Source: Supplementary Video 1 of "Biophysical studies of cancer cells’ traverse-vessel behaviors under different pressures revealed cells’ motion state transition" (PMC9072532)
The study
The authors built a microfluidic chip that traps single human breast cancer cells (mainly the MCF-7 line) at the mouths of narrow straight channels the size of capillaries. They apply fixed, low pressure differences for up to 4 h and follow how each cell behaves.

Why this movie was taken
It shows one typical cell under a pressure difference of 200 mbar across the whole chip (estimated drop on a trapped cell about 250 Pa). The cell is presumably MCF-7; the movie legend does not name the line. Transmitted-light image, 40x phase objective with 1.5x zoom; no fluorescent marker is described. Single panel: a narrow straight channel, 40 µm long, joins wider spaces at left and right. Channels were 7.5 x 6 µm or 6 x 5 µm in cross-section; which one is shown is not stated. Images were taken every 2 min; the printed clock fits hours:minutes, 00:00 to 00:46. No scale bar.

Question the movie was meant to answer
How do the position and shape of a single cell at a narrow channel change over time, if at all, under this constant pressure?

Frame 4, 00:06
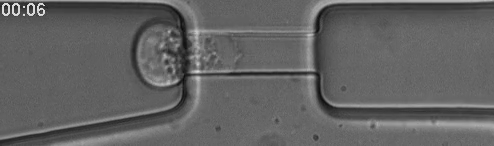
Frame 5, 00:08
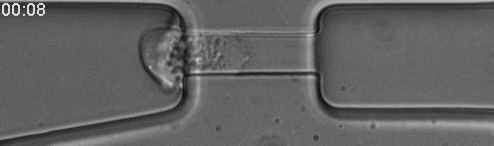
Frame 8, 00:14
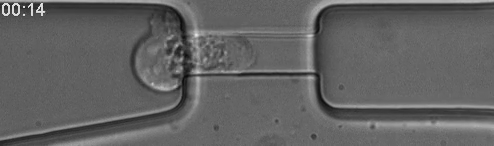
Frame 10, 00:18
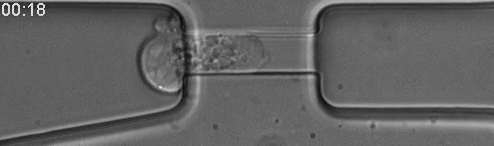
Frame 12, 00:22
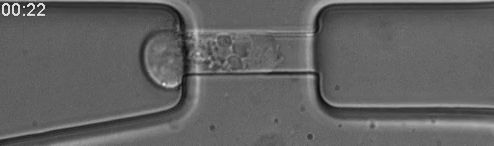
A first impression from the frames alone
Entry nearly stops and the rear moves back upstream while a side lobe spreads along the wall; entry speeds up as the lobe withdraws. Seen: at 00:08 the rear becomes lopsided with a straight flank. Between 00:08 and 00:14 the tongue gains only about 5% of the channel length, while the rear rounds up and bulges back about 2 µm. A granule-bearing lobe lies along the wall until about 00:20 and is almost gone at 00:22, when the tongue advances faster. Known: passive creep under constant pressure should not reverse the rear. Inference: cortical contractility or wall attachment may transiently oppose the load, then fail or relax. The lobe could instead be a side reservoir that takes cytoplasm from the tongue. A local pressure fluctuation, for example from a neighbouring trap opening or clogging, is not excluded.

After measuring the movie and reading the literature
Squeezed cell stalls, pulls back, then resumes entry
While being pushed into a capillary-sized channel at a fixed pump setting, one breast cancer cell nearly stopped for six minutes as its rear rounded back upstream and a lobe lay along the wall; it then moved in again, starting before the lobe had clearly shrunk.

The cause cannot be tested on these files: there is no pressure record, marker or inhibitor, and the full sequence is seen in one cell of the two filmed. What follows is a firm observation with an open mechanism.

A cell at a capillary-sized opening should creep in like a viscous drop at a fixed pump setting. This one is interrupted. Tongue granules move at 1.39 µm/min at 6-8 min, then 0.23-0.30 for three steps (8-14 min), then 0.98 at 14-16 min and up to 1.40 later. The front gains 1.8 µm in the stall, 4.5% of the channel.

The rear reverses. It jumps forward at 8 min as the body turns lopsided, then returns 2.4-2.7 µm upstream by 14 min, at 4 of 4 thresholds and in 4 of 5 height bands; the band beside the lobe stays put. In the body, 10 of 10 matched windows at 8-10 min and 6 of 6 at 10-12 min move upstream, while the tongue creeps forward. So the tongue did not feed the bulge, and the rear must have changed shape, probably partly out of plane (inference). Projected area supports this at two thresholds but not at a third.

The lobe along the wall is near full size at 10-16 min and gone by 22 min. The first reader's link needs narrowing: entry restarts while the lobe is almost full size, as the recoil ends; faster entry follows lobe loss, but speed also drops at 26-32 min without a lobe.

An active flatten-and-round cycle of the upstream half is favoured at about 50%. A local pressure dip (about 20%) is not excluded; the paper's simulated occupancy effect looks too small, but that does not cover pump faults. Passive creep explains early slowing but not the abrupt steps or reversal. Movie S2 has a stall with a wall process, but no early recoil and no resumption.

The paper partly contains this. Fig 1E plots the shallow stretch and its stills show the lobe, yet the cell is the linear example. Fig 2 shows pauses in others, Figs 4A and 5C show slowing early at 200 mbar, and active force is in the model. Left as new is the rear recoil and temporary lobe at about 10 min, before the 40 min adhesion onset assumed. It is a modest new case of known cell behaviour.

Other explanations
1. Local pressure dip, about 20%, not excluded. For: would slow entry and let the rear round up; also a lower load at 8-14 min then recovery fits the step at 14-16 min. Against: tongue does not recoil, and a dip would not make a one-sided lobe and flank. The simulated spread with trap occupancy is 65-85 Pa at 50 mbar; scaled to 250 Pa with Rf/S about 30 Pa this changes speed by roughly a third, less than the roughly 80% fall seen (inference). It does not cover pump faults or clogging. No pressure record.

2. Passive creep (fast start, slow phase, later acceleration), about 15% as whole cause; probably adds to the early slowing. For: fast initial entry is standard (PMC10225623); lobe-free speed also varies. Against: abrupt steps and rear reversal.

3. Lobe as reservoir taking cytoplasm out of the tongue, about 5%. Against: no backward granule motion in the tongue. Diversion of upstream material into the lobe is untested.

4. Nuclear jam at the mouth, about 8%. The smooth granule-free rear body may be the nucleus (inference); it stays upstream through the restart and enters later. No nuclear stain.

5. Drift, focus or splice artefact as the whole cause, below 2%.

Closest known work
Nearest, opened: PMC9072532 (source), which plots this cell's slowed stretch and proposes adhesion and active force that speed or slow entry. Left as new: the rear recoil, the opposite motion across the mouth and the temporary lobe, in one cell.

PMC10225623 (passages): T cells, fast initial entry then viscous flow; same decelerating start, no rear reversal in passages read.

PMC8130729 (passages): glioblastoma cells aspirated 30 s in 5 x 5 µm channels; retraction after pressure release, no blebs; cites Brugues 2010 on aspiration-induced blebs (not read).

PMC10045894 (passages): spheroids; tongue retraction only after pressure is lowered; cites Guevorkian 2011. From memory, unread, that reports contractile 'shivering' of aspirated aggregates: a lead only.

PMC6413237 (passages): HeLa in aspiration channels, steady protrusion lengths.

PMC5051935, PMC4255193: search listings only, not opened.

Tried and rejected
Results against or weakening the reading: strict-threshold body area falls rather than recovers (299, 248, 217 µm2 at 6, 8, 14 min); top rear band does not recoil; upstream tracking has 0 of 12 matches at 6-8 and 3 of 12 at 12-14 min; restart precedes lobe loss; lobe change is unrelated to speed; lobe-free slowing at 26-32 min; no full repeat in Movie S2.

Discarded measures: automatic apex at 4, 6, 16-20 min (spurious); first lobe box, which included the cell body; rear-tongue step correlation (rho 0.88), not independent; Movie S2 rear threshold after 30 min. Its lower-chamber signal showed no clear trend. Ten searches found no paper with this sequence, limited to open titles and abstracts.

